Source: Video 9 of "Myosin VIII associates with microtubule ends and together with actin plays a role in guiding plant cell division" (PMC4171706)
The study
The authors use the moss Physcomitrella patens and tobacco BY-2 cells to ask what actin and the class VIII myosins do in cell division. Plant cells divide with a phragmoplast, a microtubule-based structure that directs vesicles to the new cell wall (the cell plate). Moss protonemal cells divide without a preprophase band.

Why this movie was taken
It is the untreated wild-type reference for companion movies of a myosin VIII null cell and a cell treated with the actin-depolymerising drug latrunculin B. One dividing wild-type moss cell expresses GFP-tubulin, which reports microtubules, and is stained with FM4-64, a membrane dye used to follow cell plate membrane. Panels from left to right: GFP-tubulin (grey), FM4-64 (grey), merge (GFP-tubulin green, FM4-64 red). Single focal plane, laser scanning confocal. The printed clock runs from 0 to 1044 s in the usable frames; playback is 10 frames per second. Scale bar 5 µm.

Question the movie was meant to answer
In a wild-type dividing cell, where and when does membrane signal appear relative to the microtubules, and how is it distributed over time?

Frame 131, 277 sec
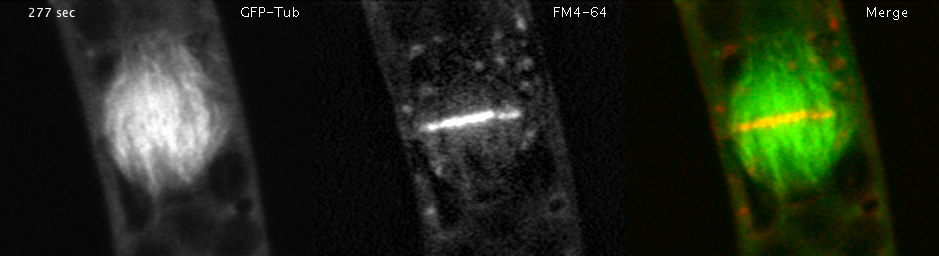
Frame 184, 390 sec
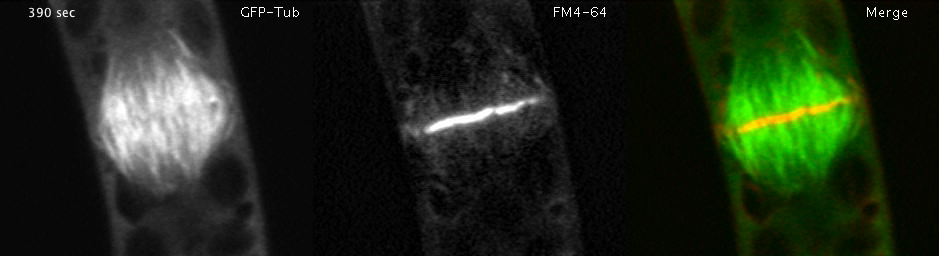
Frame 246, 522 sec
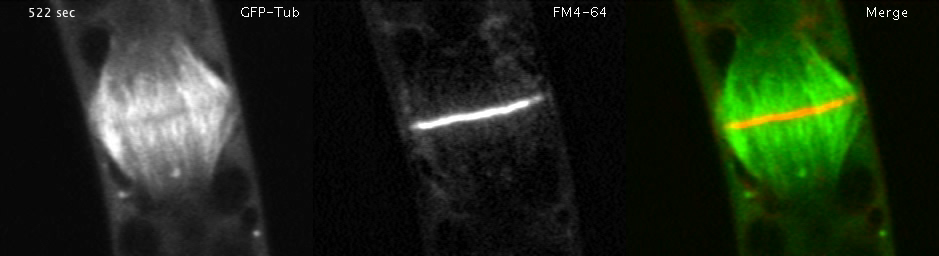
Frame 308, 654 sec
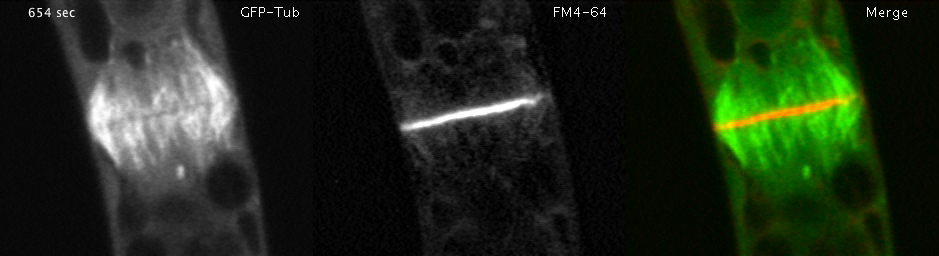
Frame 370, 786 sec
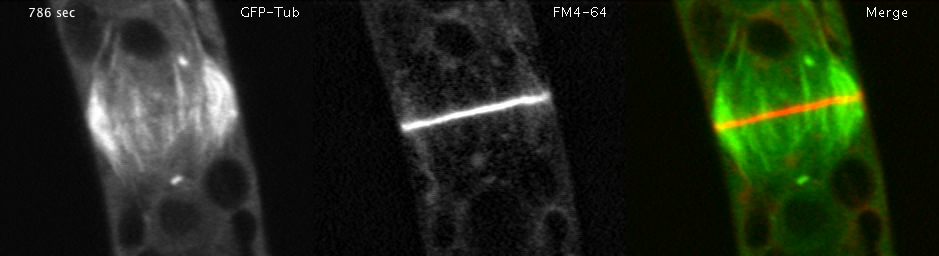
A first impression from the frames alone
Each margin pauses about 1 µm from the wall and then closes quickly. The notes describe a stall at one margin, but both ends may behave alike. The first end to finish changes position little between about 208 and 537 s, apart from a slow creep, then covers its last stretch mainly between about 537 and 596 s. The second end hovers about 0.8 µm short from about 490 to 725 s and closes mostly between 730 and 765 s. Similar gaps and fast final steps at different times suggest a local two-step docking, such as waiting for a cortical cue, actin/myosin connection or late membrane supply, rather than one global expansion rate. Phased expansion is known in other plant cells; the repeated pause near the cortex in one cell is the point of interest.

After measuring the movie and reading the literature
One cell-plate edge pauses before reaching the wall
In one dividing moss cell, one of the two visible edges of the new partition stayed about a micrometre short of the side wall for roughly four minutes and then filled the gap within about 40 seconds, while the other edge showed no comparable stop there, so a shared 'pause then dock' step is not supported.

A plant cell divides by building a membrane sheet from the middle outward until its rim joins the side walls. The reader proposed that both visible ends of this sheet, in one wild-type moss cell, wait about 1 µm short of the wall and then close quickly, pointing to a docking step.

The claim first needs both ends to behave alike. They do not: 1 of 2 shows it. It also needs z-stacks and more wild-type cells, which do not exist here.

The right end stands about 1 µm from the wall from about 490 to 720 s and closes by about 765 s. Because display gain drifts and the sheet is saturated, I also followed fixed windows. Half-filling passes at 420, 447 and 486 s, then skips about 250 s before the last two windows fill at 718-737 s. One caution: only one of four noise-scaled thresholds gives a clear plateau and step, and the brighter plate behind moves forward during the pause.

The left end lingers nearer 2 µm until about 430 s, then crosses every window to the wall at about 0.7 µm per minute. The reader's closing time is right, and one low threshold shows a brief halt near 0.7 µm, but there is no pause of minutes there. The early value near 1 µm is a separate bright body.

On the right, microtubules creep outward while the outer membrane edge waits, and beads appear in the gap before it fills. In the outermost window microtubules and membrane rise almost together, so the lead is partial. Membrane lagging and then joining is my inference; the cause was not tested.

The companion movies give one cell each. In the myosin VIII null, 1 of 2 ends barely moves for about 600 s while microtubules run ahead, then steps forward, far from its final wall contact; the other shows no clear pause. With latrunculin, the brighter right edge stalls near the wall, yet a dimmer fringe does reach outward. This argues only weakly against a cortex-specific cue.

A serious rival remains: a rim docked out of plane could sweep in. The last right windows fill nearly together, wallward first, as a sweep would give.

Figure 7A shows three stills of this cell, and the text read measures no edges. One-sided finishing is known in moss and Arabidopsis. What is left is a single-margin time course in one cell: a modest case of uneven finishing.

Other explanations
1. Focal-plane or rim-sweep effect (about 30%): a rim part docked above or below could sweep into the plane. For: the last two right windows fill almost together, wallward first (718 vs 737 s); the right end changes tilt and shape before docking. Against: the microtubule edge rises gradually and beads appear in the same plane. Not excluded; needs z-stacks.

2. Cortical docking wait shared by both ends, needing actin/myosin VIII (about 10%). For: the source model joins the phragmoplast edge to the cortex through actin; the right pause is near the wall; a brief left halt appears at one threshold; in LatB the brighter right edge (thresholds 150, 180) stays at 25.3-26.0 µm from about 200 to 500 s while microtubules reach 27.8-28 µm. Against: no left stop in fixed windows; a stall far from the cortex in the myosin VIII null. LatB evidence is mixed: the dimmer right edge does advance, to 27.5 µm, and the fringe brightens toward the wall.

3. Display, saturation, threshold or drift artefact (about 5%). For: gain changes almost threefold, the plate is clipped, and the plateau depends on threshold. Against: fixed windows show the step without an edge threshold, and right wall drift is about 0.1 µm.

4. One steady expansion rate: not favoured for the right end, given the gap of about 250 s between neighbouring windows.

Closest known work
Nearest: PMC7987345 (opened), moss SABRE paper: phragmoplasts in young moss plants often finish insertion on one side and then extend to the other. Same: ends finish at different times in moss. Differs: no near-wall pause of a membrane edge or final step in the passages read. What is left as new is only the seconds-scale course at one margin of one cell.

PMC10355833 (opened): Arabidopsis; attachment not synchronous around the plate. Same: one side first. Differs: no near-wall pause in the passages read.

PMC2490694 (opened): BY-2, FM4-64 plate diameter; roughly constant growth in controls, slower late growth and later fusion when actin is disrupted. Differs: whole diameter, so a single-end pause would be hidden.

PMC13323771 (opened): Arabidopsis; vesicle delivery coupled to phragmoplast expansion. Relevant to membrane lagging microtubules; no margin pause in the passages read.

Lead only, from memory, not found by search: a BY-2 study of phased plate expansion by van Oostende-Triplet and colleagues.

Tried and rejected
Raw thresholds alone: affected by gain and saturation. Noise-scaled thresholds: the right plateau-and-step is clear at 120 only; 90, 150 and 180 jump onto beads or a dim fringe or give a slope. A left pause at 1 µm: not supported; the early value is a transient body and fixed windows show a steady wave, although threshold 90 gives a brief halt near 0.7 µm. LatB and null kymographs use one path traced late in each movie, so plate tilt adds error, and low-threshold null left values run along the wall. The null step and spot were confirmed by eye. My earlier wording that the LatB fringe never becomes solid is withdrawn, because dimmer thresholds reach 27.5 µm. The null right margin advances and then steps near the wall at about 1250-1450 s, depending on threshold, without a clear pause. BY-2 (Video 5) was not testable.

